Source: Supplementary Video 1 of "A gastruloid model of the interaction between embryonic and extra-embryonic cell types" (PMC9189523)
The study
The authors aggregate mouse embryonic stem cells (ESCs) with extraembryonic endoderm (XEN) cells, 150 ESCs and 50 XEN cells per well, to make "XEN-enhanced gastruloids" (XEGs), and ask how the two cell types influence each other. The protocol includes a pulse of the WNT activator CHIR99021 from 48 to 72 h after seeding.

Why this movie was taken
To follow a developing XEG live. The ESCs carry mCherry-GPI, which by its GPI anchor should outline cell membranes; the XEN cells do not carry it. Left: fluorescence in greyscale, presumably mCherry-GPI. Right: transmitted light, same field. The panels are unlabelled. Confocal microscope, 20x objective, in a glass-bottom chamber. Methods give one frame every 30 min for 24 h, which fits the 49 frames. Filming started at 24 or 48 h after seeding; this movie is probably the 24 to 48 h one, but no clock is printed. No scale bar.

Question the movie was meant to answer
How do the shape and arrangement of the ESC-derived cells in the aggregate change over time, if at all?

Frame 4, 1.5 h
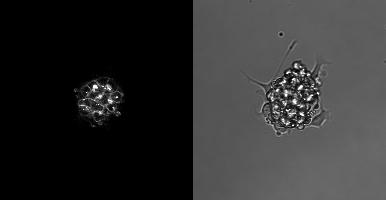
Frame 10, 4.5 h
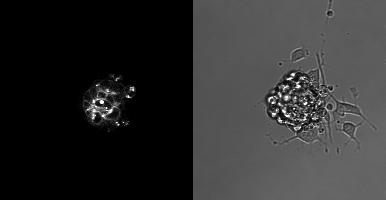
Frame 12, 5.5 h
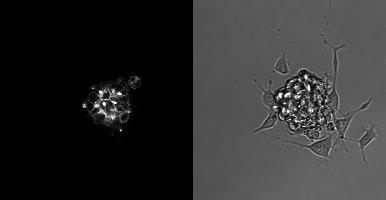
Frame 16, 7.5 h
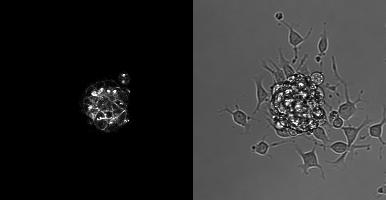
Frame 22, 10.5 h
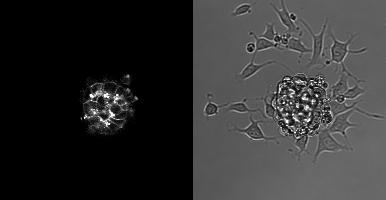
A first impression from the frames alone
Nearly complete lineage sorting by exit: unlabelled cells crawl onto the glass while no labelled ESC is seen to spread there. Seen: unlabelled processes emerge by 0.5 h, whole cells stand on the glass by 2 h, and close to thirty are there by 19.5 h. The labelled cells at the margin stay rounded, granular or fragmented, and none flattens. Inference: XEN cells grip glass more strongly than they grip ESCs, so the starting 150:50 ratio changes during imaging. Emigrants could look unlabelled if the confocal plane lies above the glass, so their identity is probable, not proven.

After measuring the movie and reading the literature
Unlabelled cells leave the aggregate for the glass
In 2 of 2 movies of aggregates with labelled stem cells, cells with no visible stem-cell label appear spread on the chamber bottom, in the main movie about 25 by the end with none of them outlined by label; they are probably the added XEN (yolk-sac-type) cells, but that was not tested with a XEN marker.

The tests that would decide this could not be run: there is no XEN marker, no plane at the glass, no stem-cell-only aggregate on glass at this age, and no count of XEN cells left inside.

What is seen is clear. The aggregate starts as a compact ball with no spread cells around it. Processes appear within an hour and whole spread cells by 2 h. By eye there are about 4 cells at 2 h, 10 at 6 h, 18 at 8.5 h, 17 at 11.5 h and 25 at both 19.5 and 24 h, each give or take three. No splice or repeat explains this.

None of the roughly 25 cells at 24 h is outlined by mCherry-GPI, and mean signal over the emigrant area is near zero in 16 of 17 frames printed. Rounded cells, being taller, are the better test: three of four sampled read exactly zero, against 12-15 for a labelled round cell attached to the aggregate. The evidence against must stand beside this. The fourth rounded cell carried a trace of signal, and faint patches lie near rounded cells at frames 7 and 49. Similar blocks occur where there is no cell, so compression may be the cause, but the display is also clipped. XEN identity for most emigrants is therefore likely, about 78%, and not shown.

'Nearly complete' sorting is not supported. Unlabelled-looking cells remain at the margin late, the count is flat over two intervals, and one probable division on the glass means the count is not the number that left. Stronger grip on glass than on stem cells is untested.

Video 2, the only other mCherry-GPI movie, repeats the spreading. None of four Sox1-GFP movies at 72-96 h does, including two described as XEN-containing. Age and microscope differ, so these are not controls, but they forbid a general claim about such aggregates.

In the passages read, the paper uses Video 1 for rosettes, says XEN cells form the outermost layer, and does not mention exit. I opened Figures 1 and 6 and the Word supplement; Supplemental Figure 1 was not supplied.

The nearest work opened describes primitive-endoderm cells on fibronectin-coated plastic as spread and motile, resembling XEN cells. What is left as new is that such cells probably leave these aggregates during imaging, a caution for reading the two movies rather than new biology.

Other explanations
1. A substantial share are ESC-derived cells that look dark through focal plane, clipping or silencing. For: clipping and up to three rounded cells with faint signal. Against: 3 of 4 sampled rounded cells at exactly zero, and XEN-like shape. About 18%.
2. Division of a few early emigrants makes most of the count. For: one probable division; the rise from 18 to 25 between 8.5 and 24 h could be division alone, although cells also leave the field. Against: about 4 to 18 between 2 and 8.5 h is too fast for division alone (inference). A contributor; about 10% as the main source. This concerns number, not lineage, so it does not compete with rival 1.
3. Loose carry-over or cells from neighbouring aggregates. Against in the main movie: no spread cells in the field at f1 and first ones at the margin. About 5%; more possible in Video 2, where some cells enter from the edge.
4. Debris or photodamage shedding: explains the small dark granules, not spread cells. Under 3%.

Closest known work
Nearest: PMC13286370 (opened): PrE cells on fibronectin-coated tissue-culture plastic are 'spread out and motile, resembling XEN cells'. Same behaviour; plated single cells, not aggregates. What is left as new is only that such cells probably leave mixed XEGs during imaging on glass.
PMC5171707 (opened): XEN lines contain rounded refractile and stellate cells. Same shapes; no aggregate exit.
PMC1933422 (opened): Gata-induced endoderm becomes dispersed refractile parietal-endoderm-like cells on gelatin. Same dispersal; no mixed aggregate.
PMC9481465 (opened): XEN cells sort to an outer layer around ES cells; filmed on PEG-hydrogel dishes. Same sorting to the surface; no exit described in the passages read.
PMC3925315 (abstract only): less adhesive cells envelop more adhesive ones.
PMC3994041 (abstract only): outer embryoid-body cells become primitive endoderm.

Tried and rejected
Automated counting: failed its positive control (0 at f5 and f13 where about 4 and 10 cells are visible). Unlabelled-rim fraction: no steady fall, but contaminated by adjacent emigrants, so it neither supports nor refutes XEN loss. Texture mask in Video 2: starts at 18,385 px with no spread cells, so discarded. Sample at f37 (108,100): inside the aggregate, not used. Samples at f14 (60,108), a spread cell, and f13 (58,73), a small dark body, both read zero but are not counted as rounded emigrants. Videos 3, 4, 6 and 7 as clean controls: age, microscope and reporter differ.

